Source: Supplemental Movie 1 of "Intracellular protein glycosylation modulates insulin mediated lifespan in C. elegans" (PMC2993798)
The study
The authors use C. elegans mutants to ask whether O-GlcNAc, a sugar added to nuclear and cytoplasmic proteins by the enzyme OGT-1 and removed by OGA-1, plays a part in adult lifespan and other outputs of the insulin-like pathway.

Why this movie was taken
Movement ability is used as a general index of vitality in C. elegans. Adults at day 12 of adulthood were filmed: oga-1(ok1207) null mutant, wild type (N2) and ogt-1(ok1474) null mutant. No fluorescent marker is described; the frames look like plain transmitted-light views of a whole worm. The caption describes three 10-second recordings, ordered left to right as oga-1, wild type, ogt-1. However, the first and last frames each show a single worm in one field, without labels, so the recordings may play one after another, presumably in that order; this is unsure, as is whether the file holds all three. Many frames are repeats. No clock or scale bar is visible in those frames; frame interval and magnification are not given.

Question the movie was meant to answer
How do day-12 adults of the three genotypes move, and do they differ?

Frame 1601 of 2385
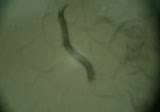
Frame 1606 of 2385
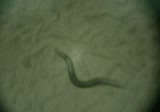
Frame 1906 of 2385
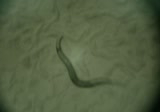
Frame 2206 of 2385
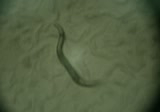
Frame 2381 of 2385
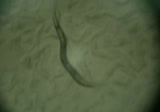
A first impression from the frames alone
Crawling is several times slower, but the bending wave stays intact. Seen: the head sets bends on alternate sides. The pharynx–intestine junction and then the trunk pass through each bend with little slip, yet the animal gains only about a third of a body length in the whole recording. Worms in the other two recordings gained most of a body length or more in under 300 frames. Known: pace depends strongly on command and motor neuron drive, while the relay of bends depends on proprioceptive B-type motor neurons. Inference: age or lost O-GlcNAc addition may lower drive or muscle speed before it damages coordination. A dwelling (feeding) state would look the same.

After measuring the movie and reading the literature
Old ogt-1 worm crawls slowly, bends still travel
In 1 of 1 filmed worms presumed to lack OGT-1, day-12 crawling was about three to seven times slower than forward crawling in the other clips although bends still passed from head to tail; the paper already reports the slowness, and one worm cannot say whether ageing, nerve, muscle or a feeding pause is the cause.

What cannot be tested comes first. The claim needs many ogt-1 animals, several ages, a touch or off-food test and gene restoration in nerve or muscle. The movie has one presumed ogt-1 worm, with genotype resting on caption order, and no other movie exists.

A worm crawls by making a bend at its head and passing it back along the body. Speed is how fast bends travel, reduced by slip. I measured these separately. The file has hard cuts at frames 805 and 1605, matching three 10-second clips. Body length is alike in all, so magnification is not the cause, and the third clip's stage is nearly still.

The third worm gained 0.34 body lengths in 760 frames, about three to seven times slower than forward stretches of the other clips. It was slow in 19 of 19 forty-frame windows. Against this, 5 of 27 comparator windows were equally slow, but never more than two in a row. The first reader overstated comparator travel: one wild-type worm reversed and gained only 0.31 body lengths net.

Bends travelled backward or stood still in 19 of 19 windows and never ran the wrong way. Wavelength was 0.58 body lengths, just below the comparators' 0.60-0.82, and bend depth lay within their range. But the wave covered only about half a body length, under one cycle. A test for even travel along the body failed on a comparator and is discarded.

Slip is real. Advance was 0.72 of wave travel, and synthetic worms showed the measure to be accurate to within about 0.1. That is more slip than in the first clip, yet a wild-type worm crawling forward also gave 0.72, so it is not special to ogt-1. Slower bend travel accounts for most of the speed loss.

The paper already reports the slowness, likens it to day-18 wild type and says day 6 was normal. With the shorter lifespan in Figure 1A, early ageing is the best explanation, about 60%, by inference. A feeding or dwelling state is about 25%, since motility on bacteria misleads. A lasting motor defect is less likely, given near-normal movement of younger or unaged ogt-1 animals. Nerve versus muscle is untested.

Figures 1, 4, 5 and 6 plot no locomotion. Age-related loss of speed is established. Only the shape-versus-tempo description is left, in one worm, so I score this low.

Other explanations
1) Dwelling or feeding state, about 25%. For: comparators show near-stops, up to 2 consecutive 40-frame windows; motility on bacteria reflects food behaviour; agar tracks are visible but food status is not stated. Against: never fast in the whole clip, though dwelling can outlast 10 s (established knowledge); authors present it as a phenotype, without counts.
2) Lasting motor or muscle defect from OGT loss, about 10%. For: mild swimming defect or trend in earlier work, quoted in PMC8604358. Against: normal day-6 movement, ogt-1 single mutants swim at similar pre-shock speed, ogt-1 males move at normal average speed.
3) Near-death individual, about 5%. Roughly two thirds of ogt-1 were alive at day 12 (Fig. 1A read by eye). Against: head still sweeps and bends still travel.
Playback or magnification artefact: unlikely; clip lengths and body lengths match.

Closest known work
Nearest: PMC2993798 (opened), the source: same worm, slowness reported; no wave or slip measure. PMC4656132 (opened, passages): maximum velocity of wild type falls with age, measured off food; no ogt-1 seen in the passages. PMC8604358 (opened, passages): ogt-1 singles swim at similar pre-shock speed, pan-neuronal OGT-1 improves ogt-1;eel-1 doubles; swimming, not aged crawling. PMC9710795 (opened, passages): ogt-1 males have normal average speed; not aged. PMC3604732 (opened, passages): head movement becomes more irregular with senescence; no ogt-1 in the passages. PMC7762513 (opened, passages): hda-3 mutants progressively lose maximum velocity; another gene. Left as new: only the description, in one worm, that tempo is low while bend spacing, depth and direction of travel look like the comparators'.

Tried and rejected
Repeated frames: none among kept frames. Stage drift: negligible for rec 3. First rec 3 tracking picked up agar tracks and read lengths near 100 px; corrected to 84-92 px. First tracking of the second rec 1 stretch failed and was redone. Checks gave no result; a check printed only drift values. Near-absence of slip: rejected after calibration. Higher slip as special to ogt-1: also rejected, because a wild-type stretch gave the same 0.72. Front-versus-rear wave speed: unreliable, discarded.

